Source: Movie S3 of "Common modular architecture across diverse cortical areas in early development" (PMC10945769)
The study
The authors image spontaneous neural activity in ferret kits aged P21-24, about 7 to 14 days before eye and ear canal opening, in sensory areas (visual, auditory, somatosensory) and association areas (posterior parietal, prefrontal), and compare how activity is organised across areas.

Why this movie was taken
It is the example recording from primary auditory cortex (A1), one of five movies, one per area. Neurons express the calcium sensor GCaMP6s from a virus (hSyn promoter) injected into layer 2/3 at P13-15. The cortical surface is seen through a cranial window by widefield epifluorescence, under light isoflurane anaesthesia and a muscle relaxant, in a quiet, dark room with no stimulus given. Single panel, greyscale, shown as ΔF/F: brighter means fluorescence further above baseline. Widefield signal pools many neurons; single cells are not resolved. The movie lasts 10 s at real speed, 151 frames; acquisition was at 15 Hz, so about 0.07 s per frame. Scale bar 1 mm.

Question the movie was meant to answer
How is spontaneous activity arranged over the surface of A1 at this age, and how does it change over time?

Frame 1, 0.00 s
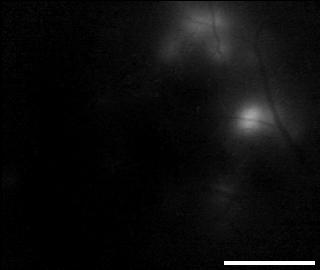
The tissue is layer 2/3 of ferret primary auditory cortex, one to two weeks before the ear canals open. Its excitatory neurons connect mainly to neighbours, since horizontal connections in early cortex are still mostly short-range (argued for ferret visual cortex, PMC11109213), while inhibitory neurons limit how far activity spreads; thalamic axons bring input from an ear that still hears poorly. When these neurons fire, calcium enters through voltage-gated channels and GCaMP6s brightens, so each patch reports the pooled firing of many cells and their processes, smoothed by a sensor that decays over hundreds of milliseconds or more. With no sound given, the recording asks what patterns the circuit makes without a stimulus, whether driven from within cortex or by spontaneous activity relayed from the cochlea and thalamus; the movie alone cannot separate these.

The cortex is already mid-event. Neurons in one compact domain about 0.3 mm wide are strongly co-active, a weaker, forked domain is active roughly 1.2 mm away, and a very faint one lies on the other side of the strong domain. The tissue between stays near baseline, so activity is modular rather than uniform. The wide silent area, including the close-up, is either inactive now or poorly labelled; later frames may tell. Surface vessels shadow the signal as thin dark lines.

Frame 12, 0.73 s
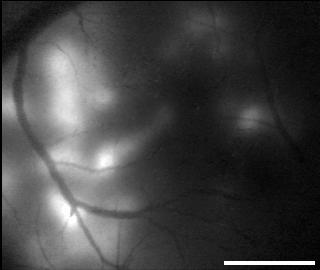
A second, much larger event ignites in the area that was silent before, so that tissue was labelled and simply inactive. Several separate groups of neurons switch on between 0.27 and 0.40 s: one beside the branching vessel leads slightly in strength, with an elongated domain and a middle one faintly active up to about 1.6 mm away. They then brighten steeply, mostly in place, through 0.73 s. No front crosses the gaps, so a slow travelling wave is unlikely; fast recurrent excitation linking the domains, or shared thalamic input, fits better. Local excitation held in check by wider inhibition could keep them apart, but that is a guess.

Recruitment also widens: the middle domain extends a tail toward the older active zone, and the tissue between domains rises, partly from neuropil and scattered light. Meanwhile the first event's domains fade without moving, as expected once firing falls and calcium clears. Different events thus engage different sets of domains.

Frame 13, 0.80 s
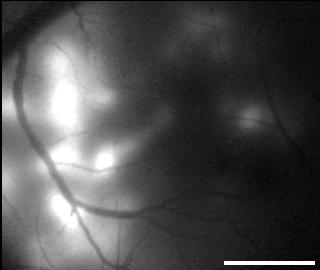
The second event is still building, at much the pace it has kept since about 0.5 s. Over this one frame, about 0.07 s, neurons in a patch beside the large vessel, next to the middle domain, and in the near half of the elongated domain gain the most, as they already did in the frame before, so this is continued strengthening in place rather than a new ignition. Two groups across the large vessel rise almost as much, the elongated domain's side lobe gains about a sixth, and the middle domain's tail gains little.

Such a steady climb suggests sustained synchronous firing across the active set, through recurrent excitation among co-active cells, continued shared input, or both; no separate extra burst is needed to explain it. GCaMP6s lags the spikes, so the firing itself came slightly earlier. The strongest patches now saturate the display, which hides their peaks and exaggerates their widening.

The tissue between the elongated and middle domains also brightens, partly through neuropil and scattered light, but stays dimmer than either, so activity remains modular even as it grows. The first event's domains are nearly steady and are not re-recruited.

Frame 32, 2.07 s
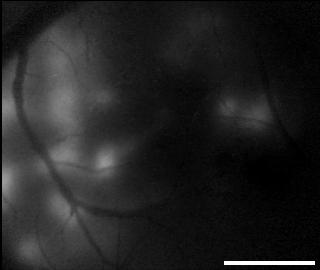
The second event peaks around 0.87 s, then winds down. Its domains dim together and largely in place over the next second, so firing has probably dropped sharply, leaving calcium clearance and slow GCaMP6s decay to set the pace. The elongated domain fades strongly while the compact middle domain stays brightest, perhaps because its neurons fired longer or peaked higher. Synaptic depression, adaptation or inhibition could end the burst; the movie cannot say which.

Other neurons fire as these fade. Beside the first event's strong domain, a patch about 0.3 mm away lights up by 0.93 s and peaks near 1.20 s; a second patch, on the opposite side toward the nearby vessel, brightens separately between about 1.80 and 2.00 s. This could be delayed local spread, but successive inputs to neighbouring groups remain possible. Across the large vessel, three groups in a row rise again together at 1.53–1.67 s. At least two of them had fired strongly with the main event and had been fading since, so this is a second volley in the same tissue, not first recruitment. Domains therefore share a broad event without sharing one time course, and a fresh burst can follow within about 0.7 s.

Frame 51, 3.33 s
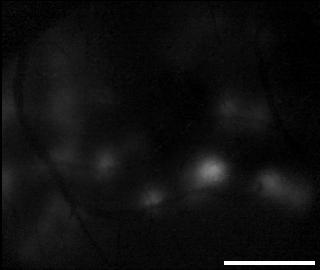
A third event ignites in tissue that stayed near baseline while the second event died away. From 2.07 to 3.13 s most active domains dim smoothly in place, as expected of calcium clearance and slow GCaMP6s decay after firing has largely stopped. The exception is a weak, brief gain at about 2.80–2.87 s in two small patches, one of them the patch beside the first event's strong domain, so sparse local firing continues without spreading.

By 3.27 s neurons in one compact domain fire strongly, with only a trace in an elongated one about 0.8 mm away and almost none in a small one about 0.7 mm to the other side; one frame later, by 3.33 s, all three are clearly active. The compact domain thus leads by roughly 0.07 s. The tissue between stays much dimmer, so the modular layout recurs with a different set of members. A very faint gain also begins in a fourth patch about 1.9 mm away, across the large vessel.

So short a lead over 0.7–0.8 mm argues against slow spread, though fast recurrent excitation or shared input reaching one group first would both fit. Recently active neurons may still be depressed or adapted, leaving rested circuits easier to ignite, but that is a guess.

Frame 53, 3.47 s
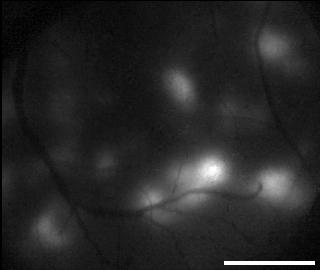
The third event grows from a local cluster into a field-wide pattern within 0.13 s. Neurons in the original three domains fire more strongly, and those between the strongest and the small one join in, forming a nearly continuous band. The vessel crossing this band shades the signal, so the patches on either side may be one active group.

Three remote domains also become active, about 1.0, 1.5 and 1.9 mm from the strongest. The farthest, across the large vessel, is not the last: it was already faintly rising at 3.33 s, whereas the two nearer ones rise only at 3.40 s; all three are clear by 3.47 s. The order of recruitment therefore does not follow distance, and the tissue between brightens only modestly, partly from neuropil and scattered light. Activity seems to jump between domains rather than sweep across them; fast network excitation or slightly staggered thalamic input could do this.

The farthest domain lights up in tissue still faintly glowing from earlier activity, so such tissue is not uniformly refractory, which weakens my rested-circuit guess. Other older domains show no gain above their surroundings, so recruitment remains selective.

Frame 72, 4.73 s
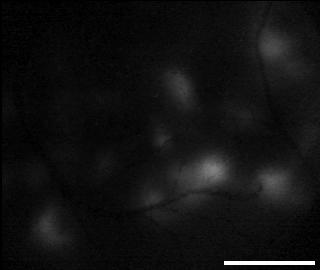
The third event peaks near 3.67 s and then ends, so this interval shows a brief field-wide burst followed by about a second of recovery. Between 3.47 and 3.67 s neurons in nearly all active domains, near and remote, intensify together, and one small group joins, about 0.6 mm from both the strongest domain and the nearest remote one. This late addition in a gap suggests weaker or delayed input reaching threshold there, rather than a passing front, since the domains on either side were already active.

From 3.87 s the domains dim together without moving, most losing over half their signal by 4.73 s. Firing has probably largely stopped, with calcium clearance and GCaMP6s decay setting the pace. Diffuse signal between domains sinks to near baseline while the domains still glow, as expected if it came mostly from neuropil and scattered light. The strongest domain stays brightest, and no fourth event has begun.

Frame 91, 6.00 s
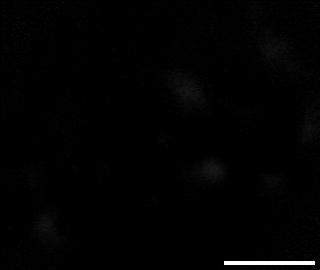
The network goes mostly quiet after the third event, though two small groups fire again weakly. From 4.73 to 6.00 s most active domains keep dimming without travelling. The strongest loses roughly half its signal every 0.5 to 0.6 s, a pace expected from calcium clearance and GCaMP6s unbinding with little further firing. Its shoulder and the small domain beside the vessel sink to near baseline first, probably because they started weaker. The residual glow is thus largely a fading record of which neurons fired most.

Decay alone does not explain everything. On one flank of the nearest remote domain, about 1 mm from the strongest, the signal stops falling and then rises by about half at 5.67–5.73 s, so neighbouring neurons there have fired again. By 5.80 s a small group at the edge of the imaged cortex, beyond the nearby vessel and about 0.7 mm from the elongated domain, also brightens several-fold from near baseline. Both gains are small and neither spreads. The nearest and farthest remote domains fade more slowly than the elongated domain, which began brighter; weak continued firing could do this.

Most of this cortex is therefore near baseline between bursts. Inhibition, depleted synapses or simply absent input could maintain the pause.

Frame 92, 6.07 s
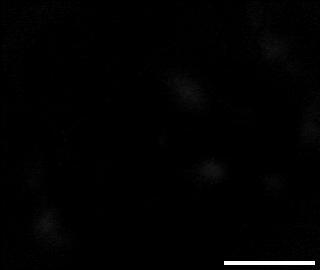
The pause may be ending in one place. Over this single 0.07 s frame, neurons in the farthest domain across the large vessel gain a little signal, while every other domain left from the third event keeps its place and dims, and the tissue between stays near baseline. At the pace measured earlier, decay should have cost this domain almost a tenth of its signal, so even a small gain means some of its neurons have probably fired again.

The gain is only a few times larger than the frame-to-frame noise, and one frame cannot separate an onset from a flicker. It is confined to that domain and perhaps the dim tissue next to it, so a shift in overall brightness is unlikely. There is no coordinated burst across the field, and the small groups that brightened at 5.67–5.93 s are fading again without having recruited anyone else. If this is an onset, the domain should go on gaining.

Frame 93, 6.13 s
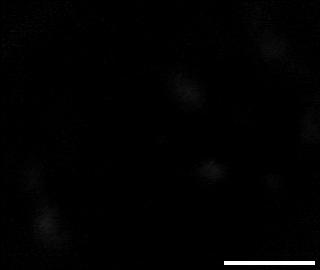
Neurons in the farthest domain across the large vessel are very probably firing again. Its signal gains for a second frame, by more than before, and a fainter patch about 0.55 mm away, only just above baseline, begins to rise with it. The other domains keep their places and dim slightly, as residual calcium and slow GCaMP6s decay would predict.

Decay alone cannot raise a signal, and both gains now exceed the frame-to-frame noise, so some neurons in these two neighbouring groups have begun to fire together, weakly, through local excitation or shared input. The activity is still confined to this small part of the field and is far dimmer than the earlier bursts. If it is the start of a fourth event, both patches should keep brightening over the next few frames and perhaps recruit others; otherwise they should resume fading with the rest.

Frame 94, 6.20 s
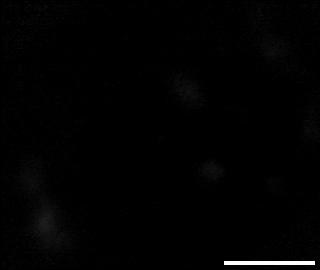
Neurons in the farthest domain across the large vessel have clearly begun firing again, along with the group about 0.55 mm away. The farthest domain gains for the third frame in a row, by more each time, and its neighbour for at least the second, as an onset predicts and flicker does not. The farthest domain is now stronger and longer, the fainter patch is broader, and a weak bridge of signal begins to join them. Elsewhere the third event's domains hold their places and stay level or dim slightly, so the gain is not a shift in overall brightness.

The new activity is thus local, and remains far weaker than earlier bursts. The bridge could mean neurons between the groups are being drawn in by short-range excitation, but neuropil signal and scattered light could also fill it. Both patches now rise together; the farther one started marginally earlier and is stronger, but that does not show that it drives the other, and shared thalamic input remains possible. The farthest domain fired in the third event, so about 2.5 s after that peak its neurons can evidently be re-engaged.

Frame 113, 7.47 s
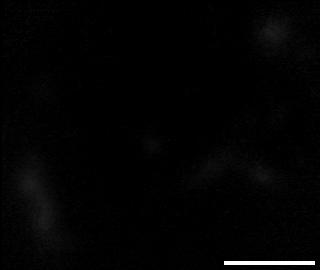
The local onset becomes a fourth event, which recruits neurons in two further stages but stays dimmer than the second and third. Between 6.40 and 6.60 s the farthest domain and its neighbour strengthen and join into one elongated band, so neurons in the gap probably fired too, rather than only scattering light. A compact domain about 3 mm away switches on in the same interval, roughly 0.2 mm from a fading third-event domain. A faint patch also appears about 1 mm from the band.

Between 6.80 and 7.07 s, as those groups begin to fade, others ignite: a bowed band and a small isolated group. The bowed band's compact end lies beside the third event's elongated domain, and its long arm passes the strongest one and reaches toward the small one. Its parts rise within about a frame of each other and no front crosses the intervening tissue, so delayed network excitation or a second volley of shared input fits better than slow spread. The band partly overlaps previously active tissue, so domain membership is reshuffled, not fixed.

By 7.47 s most groups dim in place, consistent with reduced firing and slow sensor decay.

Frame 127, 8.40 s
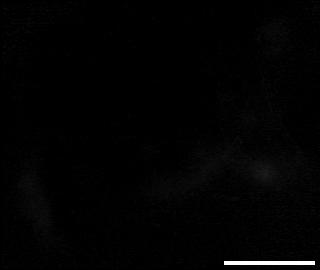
Neurons in the bowed band fire again about a second after the fourth event recruited them, in a weak, regional fifth event. First the network winds down, with one exception: the small isolated group between the two long bands strengthens at 7.53–7.60 s and then fades. Two faint patches about 0.6 mm from the bowed band's compact end also become slightly clearer by 7.80 s.

At 7.87 s the bowed band brightens along its whole length within one frame, peaking by about 8.00 s. Its compact end rises most and gains a dim flank on the side away from the arm, and diffuse signal spreads toward the two faint patches. No front is visible, so fast recurrent excitation or a shared input could drive it. The two remote groups of the fourth event keep fading and are not re-recruited, so these groups can be engaged separately.

The band then dims in place, its compact end staying strongest. At 8.40 s, however, the far part of the arm turns upward from near baseline while the compact end stays level, so a few neurons there are probably firing again. Re-firing after about a second argues against a long refractory period here, though partial depression could keep the response small.

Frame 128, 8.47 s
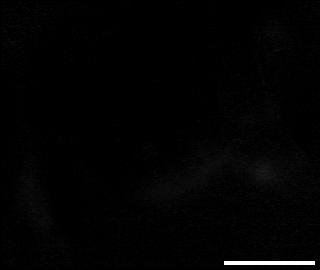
Neurons in the long arm of the bowed band have begun firing again. The arm gains signal for a second frame, clearest near the far tip, about 1.1 mm from the compact end, with a smaller rise along it toward the bend. The compact end is level or slightly dimmer, and the elongated band across the large vessel and the fourth event's remote compact domain keep fading, so this is not a shift in overall brightness.

Decay alone cannot raise a signal, and the tip had sunk almost to baseline, so the rise reports new spikes rather than residual calcium. The arm and the compact end fired together in the fifth event, but here the arm starts without its partner: input reaching only the tip, or recurrent excitation among its own neurons, could do this. The activity is still weak and local. If recurrent excitation is strong enough, the rest of the band should follow.

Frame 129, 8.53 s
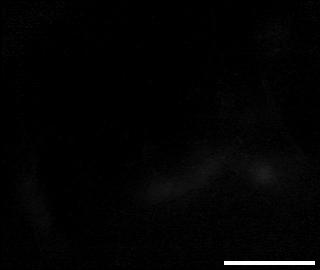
The arm's onset becomes a regional event, the sixth, as neurons along the whole bowed band fire together. The far tip nearly doubles its signal in this one frame, the arm rises by about half along most of its length, and the compact end, which had been level or fading, now gains about a quarter. The bend between them rises only slightly, and the elongated band across the large vessel shows no matching gain, so neither scattered light nor a shift in overall brightness explains the compact end's rise.

The sequence is informative: the arm's tip led by about 0.13 s, and the compact end joined about 1.1 mm away without a front crossing the dimmer bend. Excitation passing quickly between the two groups, or a shared input that reached the arm first, could produce this. In the fifth event the compact end dominated, whereas now the arm gains most, so the same set of neurons can be engaged with a different leader and different weights.

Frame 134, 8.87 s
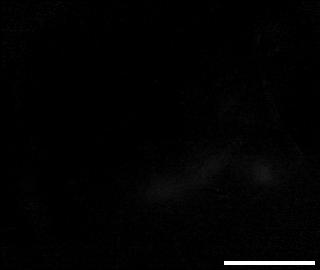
The sixth event peaks at about 8.60 s and then winds down. Neurons in the arm and in the compact end of the bowed band gain only slightly more, and from 8.67 s both dim together and in place, losing about a quarter of their signal by 8.87 s. That is the pace expected once firing has mostly stopped and calcium clearance and GCaMP6s decay take over, so the burst itself probably lasted only about 0.2 s. The arm's far tip stays clearly brighter than before the burst began.

The compact end remains the strongest signal, while the elongated band across the large vessel, last driven in the fourth event, sinks almost to baseline by 8.80–8.87 s. The groups thus drop out roughly in order of how recently and strongly they fired. No new domain ignites, so most of this cortex is back near baseline, in another pause. The bowed band has now fired three times in under two seconds, weakly each time, so it is not silenced for long after a burst.

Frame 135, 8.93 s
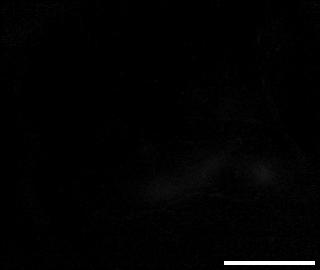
The network stays in its pause: no new group of neurons ignites over this single 0.07 s frame, and what remains is the fading trace of the sixth event. The bowed band's compact end and long arm keep their places and lose about a tenth of their signal, as slow calcium clearance and GCaMP6s decay would predict with little firing left.

At this low level the band reads as two groups, with the compact end separated from the arm by a dimmer stretch at the bend. Neurons there fired little in the last burst, so their signal reached baseline sooner, although a vessel shadow could contribute. A very faint patch beside the arm is within the noise, so I would not count it as recruitment. Weak, unsynchronised firing could still go undetected.

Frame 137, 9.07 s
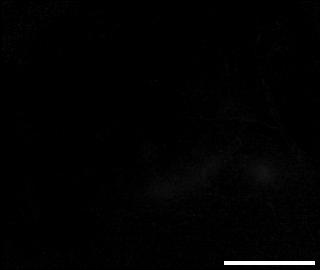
The network is still mostly in its pause, but neurons beside the compact end of the bowed band may be starting to fire. At 9.00 s the compact end, its surroundings and the arm all dip slightly, as calcium clearance and GCaMP6s decay predict with little firing left. At 9.07 s the arm stays level, whereas the compact end regains a little signal and the dim tissue on the side away from the arm brightens more clearly.

Decay alone cannot produce such a rise, and it is local, so a few neurons on that flank are probably firing again, through local excitation or fresh input. It is still a single-frame gain, only a few times the noise, so I would not yet call it an established event. Renewed firing should make the compact end and its flank keep brightening; flicker should let them resume fading.

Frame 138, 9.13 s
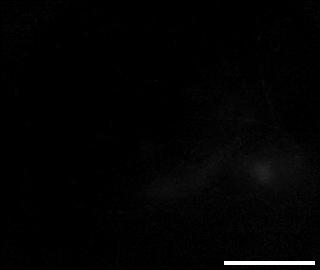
Neurons in the compact end of the bowed band and in its outer flank have begun firing again, in a small seventh event. Their signal rises for a second frame, and over this 0.07 s the compact end gains about three quarters of its strength, far more than the recent flicker. Renewed firing predicted this; flicker should have let the signal resume fading.

The compact end both brightens and widens in place, and the much dimmer flank on the side away from the arm, which rose first at 9.07 s, reaches about 0.4 mm from the core. Tissue toward the bend also brightens. Neurons there may be joining through short-range excitation, but neuropil and scattered light could contribute. The long arm gains very little, so this is not a shift in overall brightness: the two groups fired together in the fifth and sixth events, but are not obligatorily coupled.

The onset comes only about half a second after the compact end last fired in the sixth event, so its neurons recover quickly. Local recurrent excitation or fresh thalamic input could be driving it, and it is still weak.

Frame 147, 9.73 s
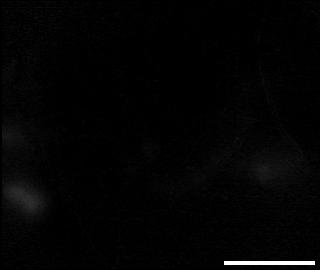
An eighth event ignites at the far edge of the imaged cortex, about 2.6 mm from the bowed band's compact end, while that end's own event stays weak and brief. The compact end gains little after 9.20 s and then fades in place until 9.67 s, and the long arm sinks toward baseline, so the seventh event never recruited the wider band.

At the edge, neurons in an elongated domain about 0.5 mm long show a trace of signal at 9.47 s and then brighten steeply, mostly in place, through 9.73 s. Their tissue had returned to baseline, and about a third of it overlaps the fourth event's elongated band, so part of that tissue is re-used in a new pattern. A second group, about 0.7 mm away, is barely visible at 9.60 s and clear by 9.73 s. The tissue between them stays dim, which again suggests fast excitation or shared input engaging separate modules. Both groups lie near the field edge, so the event may extend, or have begun, beyond it.

At 9.73 s the dim flank of the compact end also brightens again, nearly doubling in one frame. No front crosses from the edge, so this is either separate local firing or a long-range link; the movie cannot tell.

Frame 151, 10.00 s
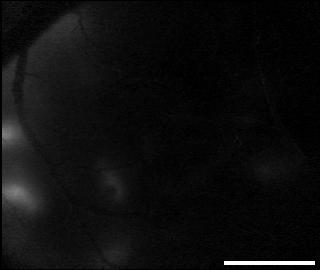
The eighth event grows from two groups at the field edge into a regional pattern, and it is still building when the movie ends. Neurons in both groups fire harder through 10.00 s; the elongated domain gains most on its edge-facing half, so the event probably extends beyond the imaged cortex. By 9.93 s two more groups switch on, about 1.1 and 1.3 mm from that domain: a small hooked one and a fainter one 0.8 mm from it. They appear together with no front crossing the gap, again favouring fast network excitation or shared input.

A broader, smooth glow also rises from 9.80 s along the border of the exposed cortex beside the large vessel, in step with the two edge groups. It is strongest right at that border, about 1.4 mm from the nearest bright group, and falls off into the tissue. Light from active cortex hidden beyond the border is a likely source; weak widespread firing or neuropil input could contribute.

Meanwhile the bowed band's compact core fades, while its flank, which brightened at 9.73 s, holds until about 9.87 s, so that group does not follow the edge event. Over ten seconds, A1 repeatedly recombined separate modules rather than repeating one fixed pattern.

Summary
Layer 2/3 neurons in this young auditory cortex fire together in local groups. Their pooled spiking lets in calcium and brightens GCaMP6s, which fades more slowly than the firing itself. With no stimulus given, I count eight events. The first was under way at 0.00 s. The second ignited at 0.27–0.40 s and peaked near 0.87 s, with neighbouring and edge groups firing again until about 2 s. The third, the most widespread, began in one domain at 3.27 s, had recruited remote domains by 3.40–3.47 s and peaked near 3.67 s. After a pause broken only by weak firing in two small groups, a dimmer fourth event grew in stages (6.07–7.07 s). One bowed band then fired three more times: as a whole (7.87–8.00 s), led by its arm (8.40–8.60 s), and in its compact end alone (9.07–9.20 s). An eighth event, begun at 9.47 s, was still building at 10.00 s. Between events, domains mostly dimmed in place, as calcium clearance and sensor decay predict. Local recurrent excitation restrained by inhibition could produce such modules: in young ferret visual cortex, light-evoked modules survive silencing of the visual thalamus but not block of cortical excitatory synapses (PMC11109213). Here, what triggers each event, cortex or relayed spontaneous input, remains unknown.

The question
Spontaneous activity in A1 is modular. Several separate domains, a few tenths of a millimetre wide and often 0.7–1 mm apart, become active together while the tissue between stays dimmer (3.33–3.67 s is clearest). Over time it is episodic: domains ignite within a few hundred milliseconds, mostly in place, then fade during quieter pauses (4.73–6.00 and 8.67–9.00 s). Membership changes between events (compare 0.00, 3.47, 7.07 and 10.00 s), although some tissue is re-used, in one case after only half a second. The movie answers the question clearly for this recording, but only partly for A1 generally: ten seconds from one animal under anaesthesia cannot establish regular spacing, stable correlations or origin.

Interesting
1. Domains recombine. The bowed band's compact end and long arm fired together at 7.87–8.00 s; at 8.40 s the arm led and the compact end joined about 0.13 s later; at 9.13 s the compact end fired almost without the arm. Modules may be flexibly coupled. I am confident of the separation, less so of the mechanism. Long recordings with correlation maps, then two-photon imaging, would test it.

2. Distant groups join without a visible front, and not in order of distance. In the third event the farthest domain (1.9 mm) was already faintly rising before the nearest remote one (1.0 mm), and the fourth event's last stage came after several tenths of a second. Fast imaging of ferret visual cortex likewise found events poorly described by a linear wave (PMC12160389). Network excitation or staggered thalamic input are guesses. Faster imaging while silencing cortex, thalamus or cochlea would separate them.

3. A smooth glow along the border of the exposed cortex accompanied the last event (9.80–10.00 s), unlike the compact domains. It rose with the edge groups and was strongest at the border, so it may be light from active cortex hidden beyond it; weak widespread firing is possible. My confidence in either is low. A wider window and depth-resolved recording would help.

